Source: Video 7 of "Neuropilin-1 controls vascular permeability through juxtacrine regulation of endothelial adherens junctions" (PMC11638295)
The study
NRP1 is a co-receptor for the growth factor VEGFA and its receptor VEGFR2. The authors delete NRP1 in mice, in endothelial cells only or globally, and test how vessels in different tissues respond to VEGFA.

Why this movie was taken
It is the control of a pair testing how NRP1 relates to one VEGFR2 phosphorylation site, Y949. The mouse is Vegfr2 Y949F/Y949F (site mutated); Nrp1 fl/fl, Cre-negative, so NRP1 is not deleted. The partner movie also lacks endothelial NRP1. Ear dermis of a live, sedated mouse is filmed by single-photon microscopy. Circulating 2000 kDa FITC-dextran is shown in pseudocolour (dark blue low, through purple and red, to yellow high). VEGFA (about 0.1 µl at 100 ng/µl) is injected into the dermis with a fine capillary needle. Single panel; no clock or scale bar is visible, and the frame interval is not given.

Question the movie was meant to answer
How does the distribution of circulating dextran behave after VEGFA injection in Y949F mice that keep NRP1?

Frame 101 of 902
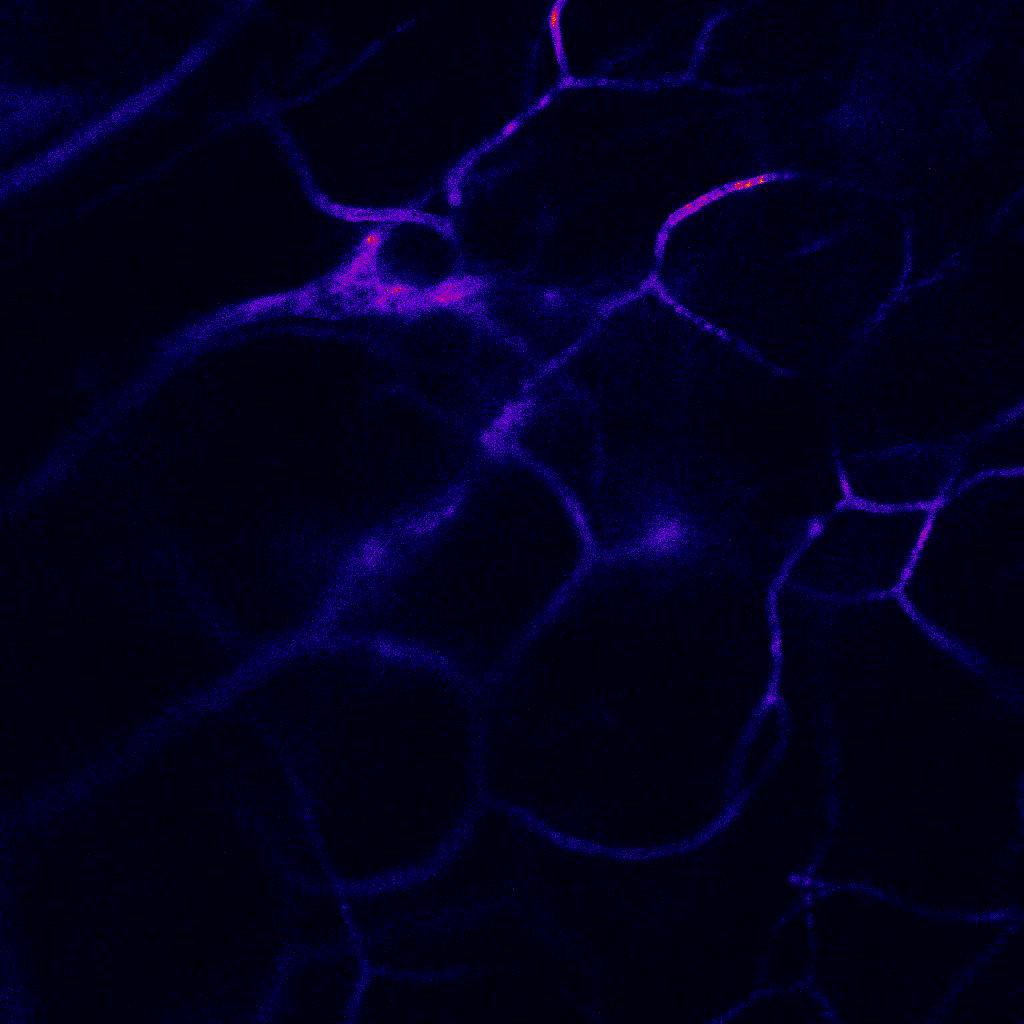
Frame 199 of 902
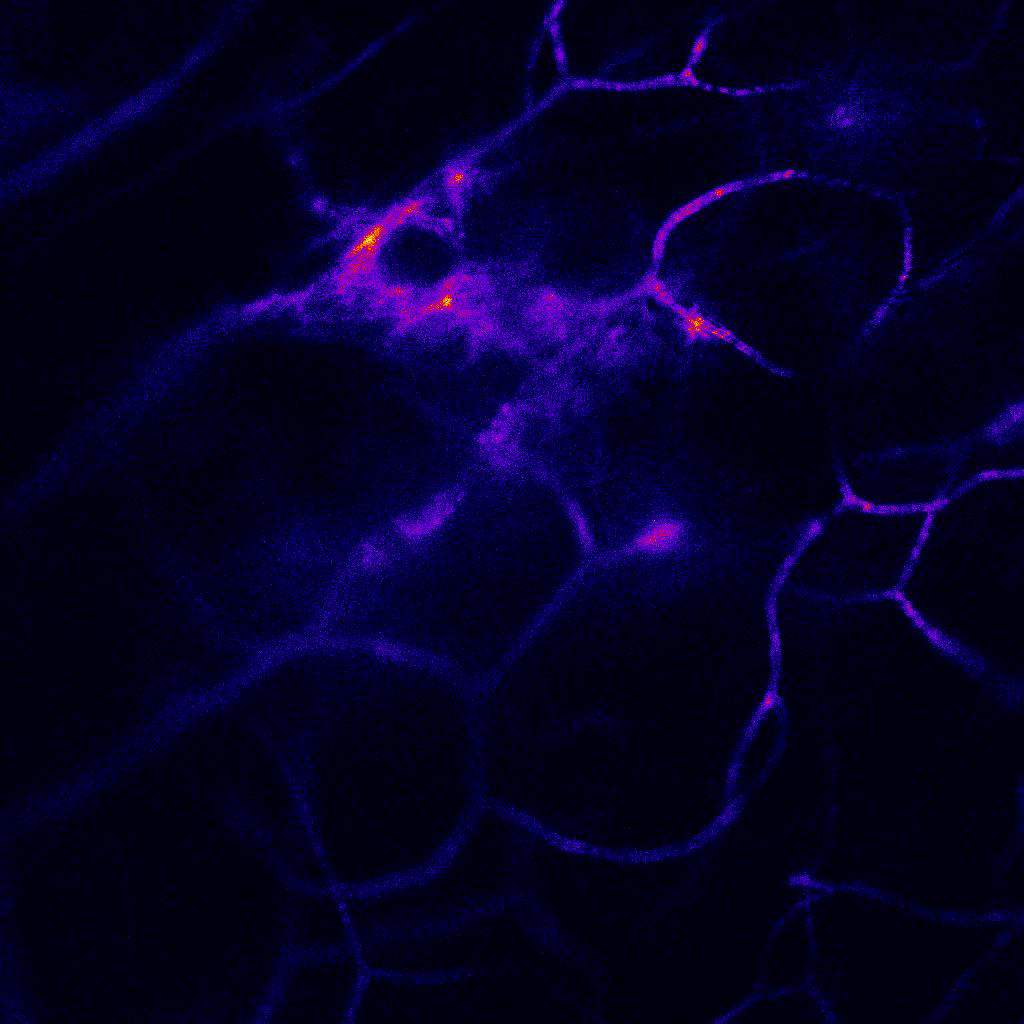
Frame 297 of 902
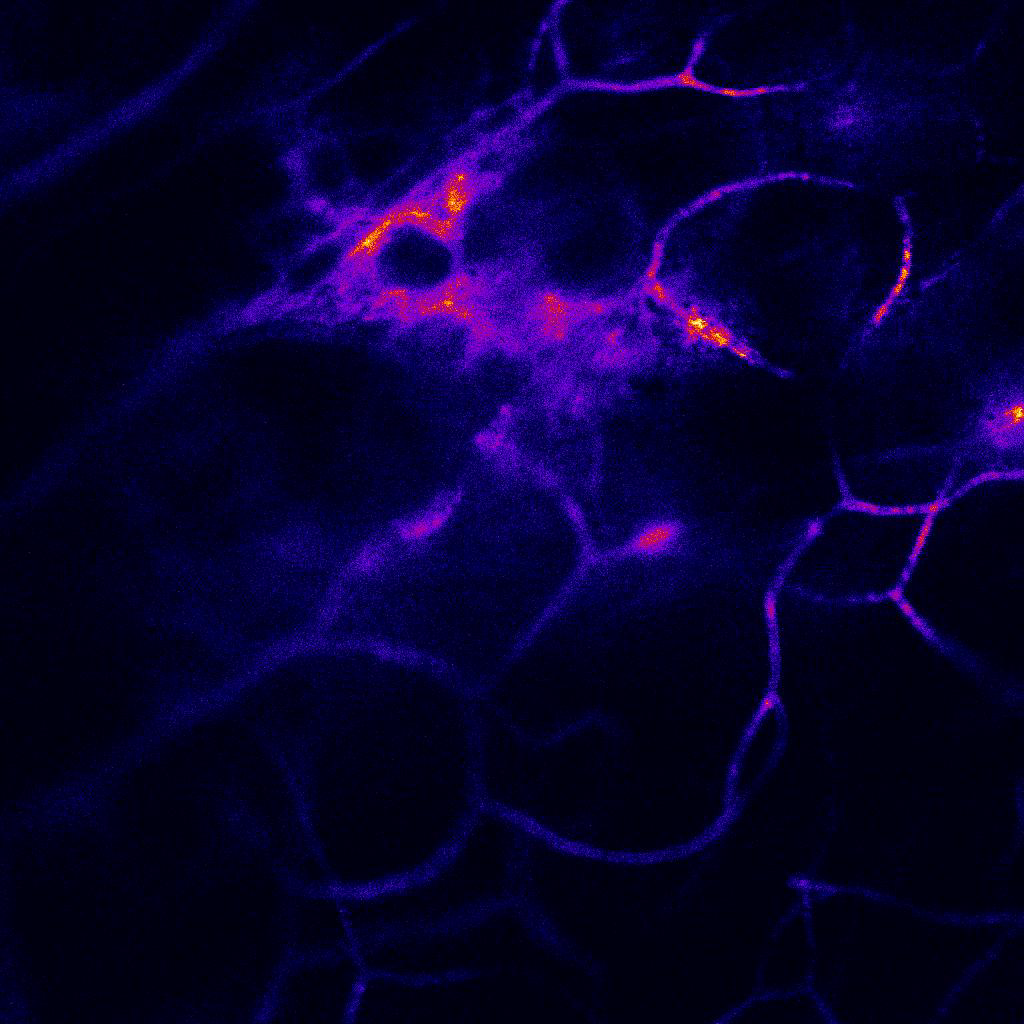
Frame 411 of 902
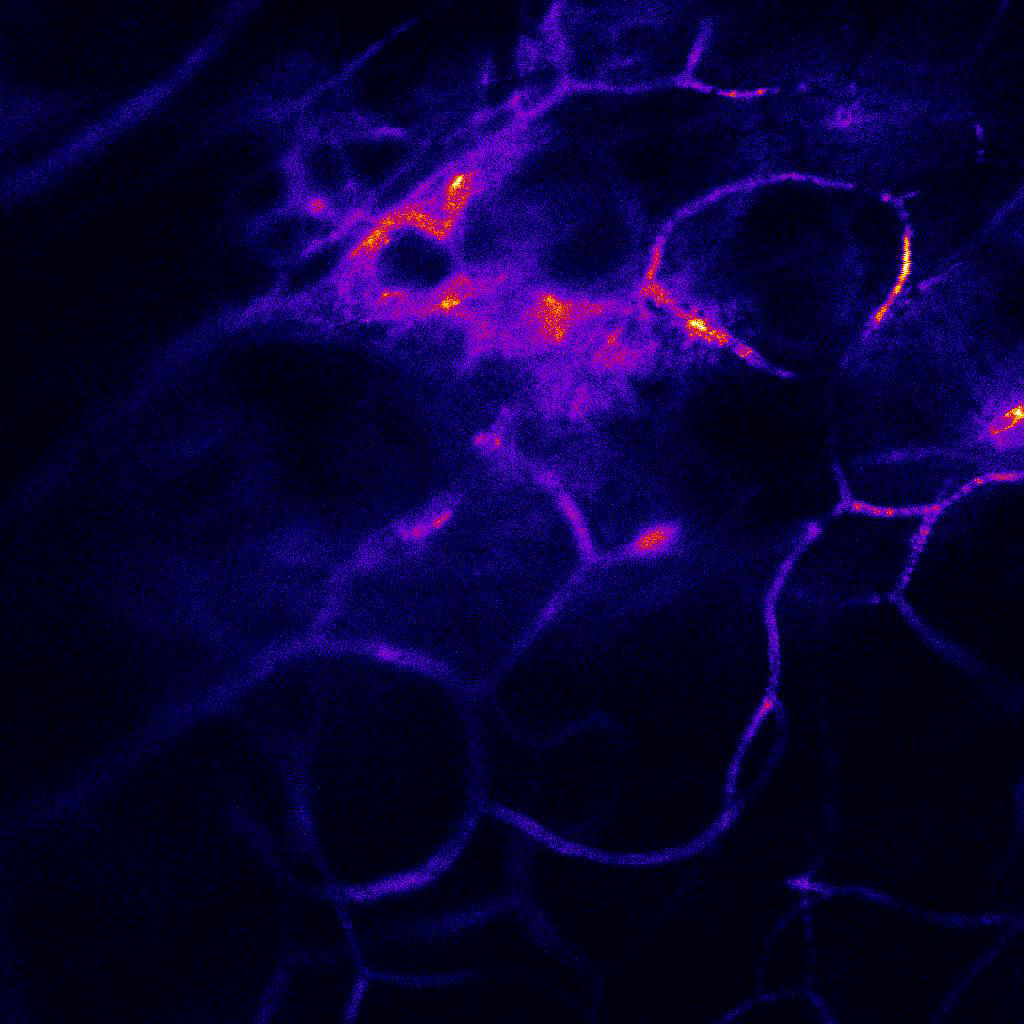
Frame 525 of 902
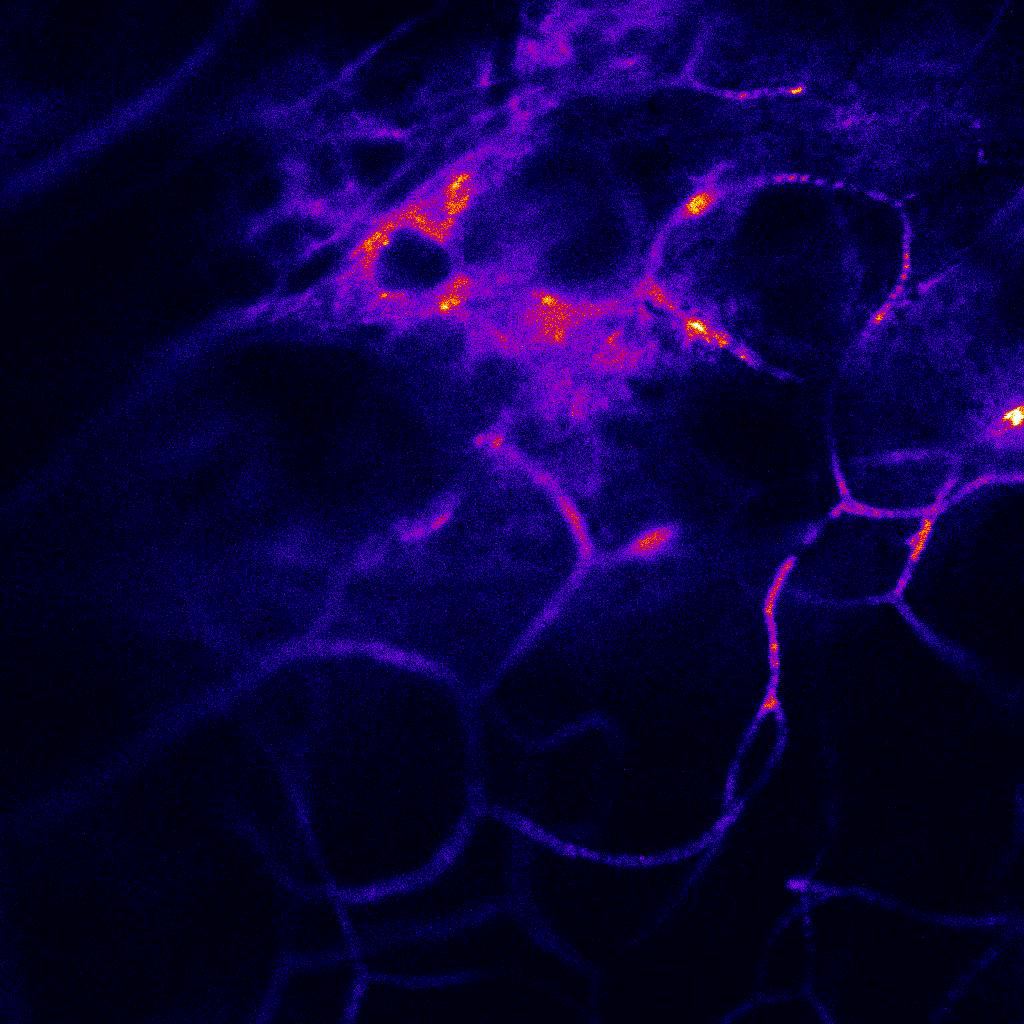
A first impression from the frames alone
The large pool between junction and arch forms around a spot that was there before it, suggesting its own source. Seen: at about frame 101 a small isolated dot lies in nearly dark tissue between junction and arch. It stays in place (frames 129, 155, 181) while haze closes around it, becomes the core of the largest pool (frames 283-411), and from about 515 to the end is one of the brightest compact points there, while other cores soften. In frames 1-41 the same place holds the far part of a thin branch leaving the junction. Inference: this may be where that branch turns in depth, so the pool may be fed from its own opening at a bend or branch point rather than by overflow from the junction, as the notes imply. The late compact core could be an opening still leaking, plasma in a lumen seen end-on, or a perivascular macrophage holding dextran.

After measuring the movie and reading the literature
One leak pool starts from its own dot
In one movie of one mouse, tracer leaking after VEGFA injection forms a pool around a fixed bright dot on a small side vessel and is separated from the leak at the larger junction by a darker gap, so the junction is not its only source; this is an ordinary discrete leak site.

VEGFA makes small skin vessels leak at scattered points. The question was whether the largest pool here spilled over from a bright vessel junction or had its own source. This is one site in one animal.

First, what went against the proposal. Threshold timing showed haze reaching rings around the dot outward in six sectors, but a bright centre favours that result. When each ring is scaled to its own rise, order is outward to the west and east, and almost so to the north. The south is outward only for about 15 px and then fills nearly at once, and the south-east also fills from the diagonal vessel. Four of 150 random points match the dot's outward score of 5 of 6, although none of the 14 other vessel points does. The dot may therefore be one of several openings, or leak above or below the plane.

What holds: the dot is fixed within a few pixels after drift correction. It is not new at frame 101; it is a bead on a thin branch from frame 1 and shows through the focus change. The branch continues past it. A darker gap between junction and dot lasts to frame 821, and on the junction side tissue nearer the dot fills first. The halo broadens relative to the core, so it is not just blur. Junction-only overflow is rejected.

What the dot is remains untested. A leak opening on the side branch is the best reading. The late bright core is less certain: it rises from 170 to 204 between frames 463 and 639 and is 193 at 871, while the nearby pool falls from 88 to 68. Uptake by a perivascular cell, stalled concentrated plasma and slow leak all remain possible. At least one other core also persists.

Of four other movies opened, two have a pool peaking at a separate site, though one splits into several cores; the partner shows similar foci by eye, and one leaks mainly as a sheet. The full test was not repeated there, and no vehicle movie exists, so nothing specific to Y949F or VEGFA follows.

The paper counts such leakage sites. Fig. 4C shows this pool after merging; Figs 1 and 2 use the same assay. PMC6048163 had already followed single leak points on capillaries and venules with kymographs. This is a new example of a known kind. Its use is a caution: merged pools at one late time may hide separate sources. A z-stack, endothelial reporter and macrophage marker would settle the core.

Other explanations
1. Junction overflow only (about 4%): predicts one front moving junction to dot; contradicted by the valley and by rings nearer the dot filling first on the junction side (W 133 to 165).
2. Several openings, the dot being one, with others on the diagonal vessel or below the plane (about 30%, compatible with the main reading): for, the flat S and reversed SE onset and south ratio of 1.06; against, the dot leads at all early frames.
3. Perivascular macrophage or other cell: unlikely as early source (about 5%), since the dot precedes the haze; about 35% for the late core, which rises and holds while the pool falls. No marker.
4. Stalled, concentrated plasma or lumen seen end-on: about 30% for the late core. Slow continuing leak: about 25%; against it, the pool is declining.
5. Focus, drift or display artefact (about 3%): explains the apparent first appearance at 101, not the valley or the halo broadening.

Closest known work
PMC6048163 (opened) is nearest: same ear assay from related authors; VEGFA164 makes 2000 kDa dextran leak at points on capillaries and venules, followed by kymographs just outside the wall. Left as new here: only that one merged pool in a Y949F mouse resolves into separate sources, plus an unexplained late core.
PMC9348850 (opened): discrete histamine leakage sites in segments with low or mixed Cldn5.
PMC4814575 (opened): Y949F suppresses VEGFA leakage; the passages read did not describe single sites.
PMC9672103 (not opened; abstract only): mast-cell-linked hotspots, but for neutrophils.

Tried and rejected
Junction-only overflow: rejected. First appearance at frame 101: rejected; bead there from frame 1. Dead-end branch: not supported; it continues to the diagonal vessel. 'Outward in all six sectors': withdrawn after self-normalised onset. Dot as unique outward centre: not fully supported, 4 of 150 random points match its score. Brightening of the dot as mere blur: rejected by halo broadening. Pre-injection brightening as a predictor: weak, exploratory. Searches for dextran-holding macrophages at VEGFA leak sites: no close match.

